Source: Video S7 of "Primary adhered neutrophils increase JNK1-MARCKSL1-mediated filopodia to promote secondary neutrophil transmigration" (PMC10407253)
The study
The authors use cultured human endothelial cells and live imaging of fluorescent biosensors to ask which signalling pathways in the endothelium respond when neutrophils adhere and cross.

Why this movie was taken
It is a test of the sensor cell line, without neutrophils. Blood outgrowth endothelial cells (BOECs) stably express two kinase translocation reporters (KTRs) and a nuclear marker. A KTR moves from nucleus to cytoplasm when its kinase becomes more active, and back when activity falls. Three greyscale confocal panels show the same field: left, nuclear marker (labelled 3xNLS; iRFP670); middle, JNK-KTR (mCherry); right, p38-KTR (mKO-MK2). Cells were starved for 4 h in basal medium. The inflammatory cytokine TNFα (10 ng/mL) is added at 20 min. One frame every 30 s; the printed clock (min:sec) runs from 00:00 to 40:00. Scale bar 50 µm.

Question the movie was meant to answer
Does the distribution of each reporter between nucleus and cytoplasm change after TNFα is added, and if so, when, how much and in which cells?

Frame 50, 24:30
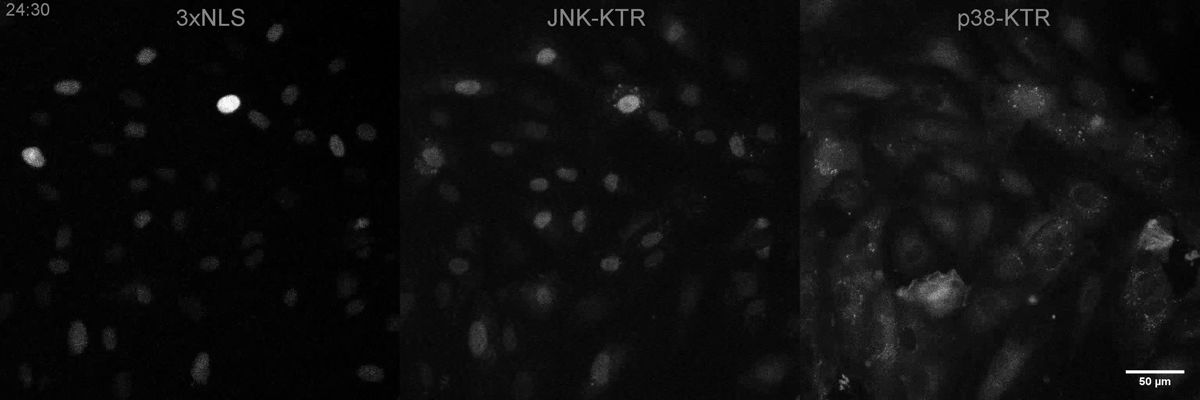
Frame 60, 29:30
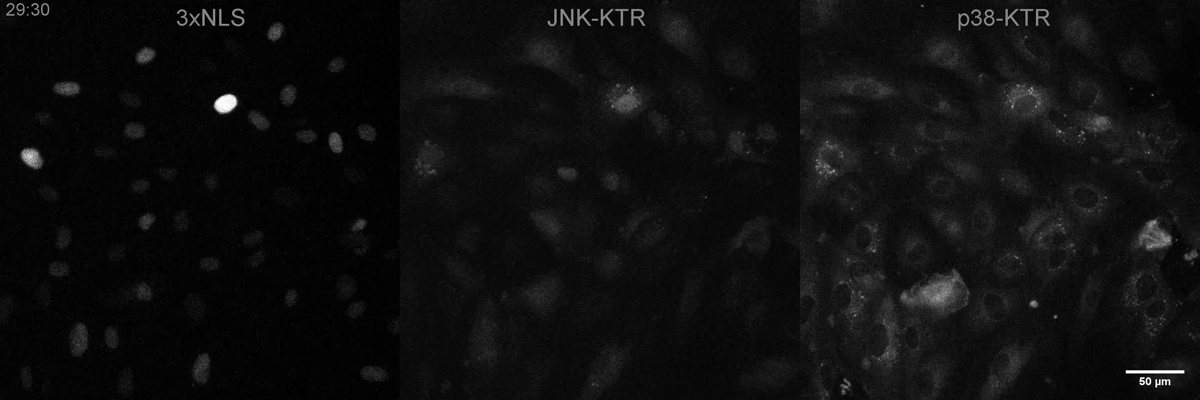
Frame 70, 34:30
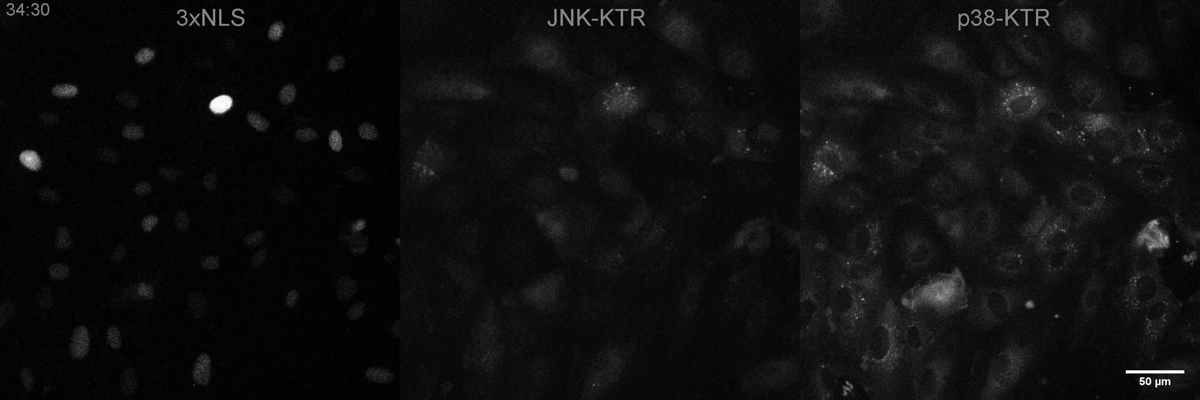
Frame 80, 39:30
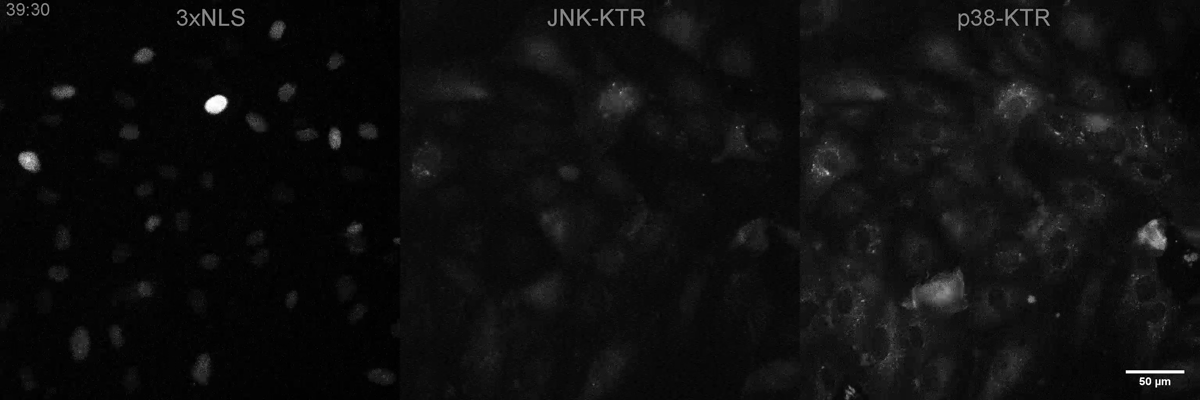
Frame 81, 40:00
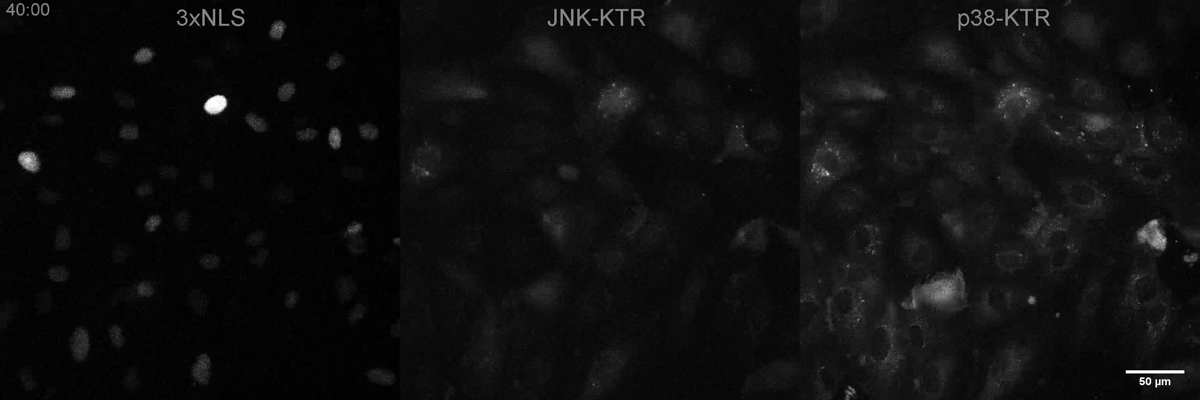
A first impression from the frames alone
A single central cell keeps both kinase reporters nuclear while touching neighbours respond. Seen: after about 30:30 this is the only distinct JNK-KTR oval left in the centre. It dims slightly with no cytoplasmic gain, and the notes record its p38-KTR nuclear ratio as unchanged. The adjacent cells emptied by about 27:00-30:30. Its 3xNLS nucleus stays intact and nearly in place, so a focus artefact or nuclear loss is unlikely. Inference: because both branches fail together, the block probably lies above the split to MKK4/7 and MKK3/6, such as few surface TNFR1 (shedding or internalisation) or a failing adaptor complex. A general nuclear-export fault or a cell-cycle state is also possible. A fractional non-responder in a saturating bath stimulus would matter for any single-cell reading of neutrophil-evoked signals.

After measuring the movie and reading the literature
One endothelial cell barely responds to TNFα
In a sheet of blood-vessel lining cells given an inflammatory signal, one of 45 tracked cells kept most of two kinase sensors inside its nucleus while its neighbours exported them within minutes; it showed only a late, small loss, and the cause was not tested.

The mechanism cannot be tested here: no receptor, phospho-kinase, bypass stimulus or export check exists for this cell, and no other movie images JNK/p38 after acute TNFα. What can be shown is one exception, 1 of 45 tracked cells.

When TNFα arrives, JNK and p38 reporters leave most nuclei; the median onset of JNK loss is about 4 min after addition. One cell in the central group largely keeps both. By the last four minutes it retained 75% of its JNK nuclear contrast, against a median 11% in 44 others and at most 41% in the 38 with a stable nuclear marker. It retained 67% for p38, against a median 20% in 15 comparable cells. Over eight choices of ring and baseline it stayed first for JNK among marker-stable cells, and second for p38 in six, third and fifth in two. Five neighbours raised JNK C/N to 0.66-1.03 while its own stayed at 0.17. Its marker was unchanged, so focus and bleaching do not explain the retention.

Several measurements narrow the first reader's claim. From about 29:30 both reporters lose some nuclear contrast (JNK 33 to 24, p38 16 to 9) while the marker falls about 10%; sustained JNK loss starts at 34 min against a median of 24.25. Whole-nucleus p38 loss ranks only 12 of 45, and p38 C/N rises x1.24. Another cell, 42, keeps p38 while losing JNK. Cell 17 is slow but fills its cytoplasm, which hints at a graded tail. "Late and weak", chiefly in JNK, fits better than "blocked".

Joint retention of two reporters suggests low common input, and the two reporters' retention correlates across other cells (Spearman 0.48-0.83, one setting p=0.12). Shape and optics may contribute. I give weak or delayed common signalling about 55% and a reporter or transport fault 25%; TNFR1 loss specifically is speculation.

The paper calls TNFα-induced JNK translocation homogeneous. Figure S1F shows no blue trace that I can see staying at zero, though controls hide that band; p38 traces in S1G overlap controls. Figure 3 sorts responders for neutrophils only. A fixed detection threshold may have dropped this dim cell (inference). In the ERK/Akt TNFα movie 18 of 18 tracked cells responded in ERK.

Non-responding and delayed cells are known for NF-κB (PMC4608393) and for kinase reporters under other ligands (PMC8977056; PMC7723811). What remains new is a single endothelial JNK/p38 example: real, n = 1, modest, and useful as a caution against "homogeneous".

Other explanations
(1) Reporter or nuclear transport fault in this cell (about 25%). For: would hold both reporters without any kinase difference. Against: p38-KTR is already partly cytoplasmic at rest (C/N 0.52), and both pools fall late. Not excluded.
(2) Cell state, e.g. cell cycle or high phosphatase (about 12%, may also be the cause of the main reading). Nuclear area stable near 275-295 px with no condensation; otherwise untested.
(3) Local shielding from TNFα (about 5%). Neighbours on all sides respond; a cell lying under another cannot be excluded in one plane.
(4) Focus, bleaching or display artefact (about 3%). Marker ratio 1.00, JNK contrast 31.6 to 31.6 before TNFα, result stable over ring and baseline choices. Part of the small late dimming could still be focus (marker falls about 10%).

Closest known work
Nearest: PMC4608393 (Kellogg 2015, passages opened): digital NF-κB activation by LPS and TNF in mouse 3T3 cells, with the input setting the responding fraction and weak sustained input giving delayed, heterogeneous activation. Same: failing or delayed single cells upstream of kinases. Differs: NF-κB, fibroblasts, no paired JNK/p38.
PMC8977056 (Chavez-Abiega 2022, passages opened): flat non-responding clusters for ERK/Akt KTRs under GPCR ligands in HeLa. Differs in kinases, ligand and cell type.
PMC7723811 (Ma 2020, passages opened): ERK-SKARS EGF non-responders identified and removed before clustering.
PMC10407253 (source, opened): about 50% JNK responders to neutrophils, "homogeneous" to TNFα.
PMC3313907, PMC2222661: not opened, titles/openings only (TNF heterogeneity models).
Left as new: one endothelial cell with JNK and p38 reporters both retained after acute TNFα. Nine searches of titles/abstracts found no such case, which is weak evidence of absence.

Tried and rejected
Whole-nucleus and ring-median measures: cell 22 looks ordinary in p38 (rank 12 of 45), as rings are quantised and overlap neighbours; replaced by interior-minus-ring contrast, then checked over eight settings. I chose that measure after the first, so the p38 evidence is weaker than the JNK evidence. Tracks 33 and 53 (implausible ratios, small non-nuclear objects) dropped. Cells 8 and 20 excluded from the clean set for marker gain x1.5-2.0; cell 17 rejected as a second non-responder because its cytoplasm fills. A check returned no output and was rerun as a check. Absolute block: rejected, since both reporters decline late.

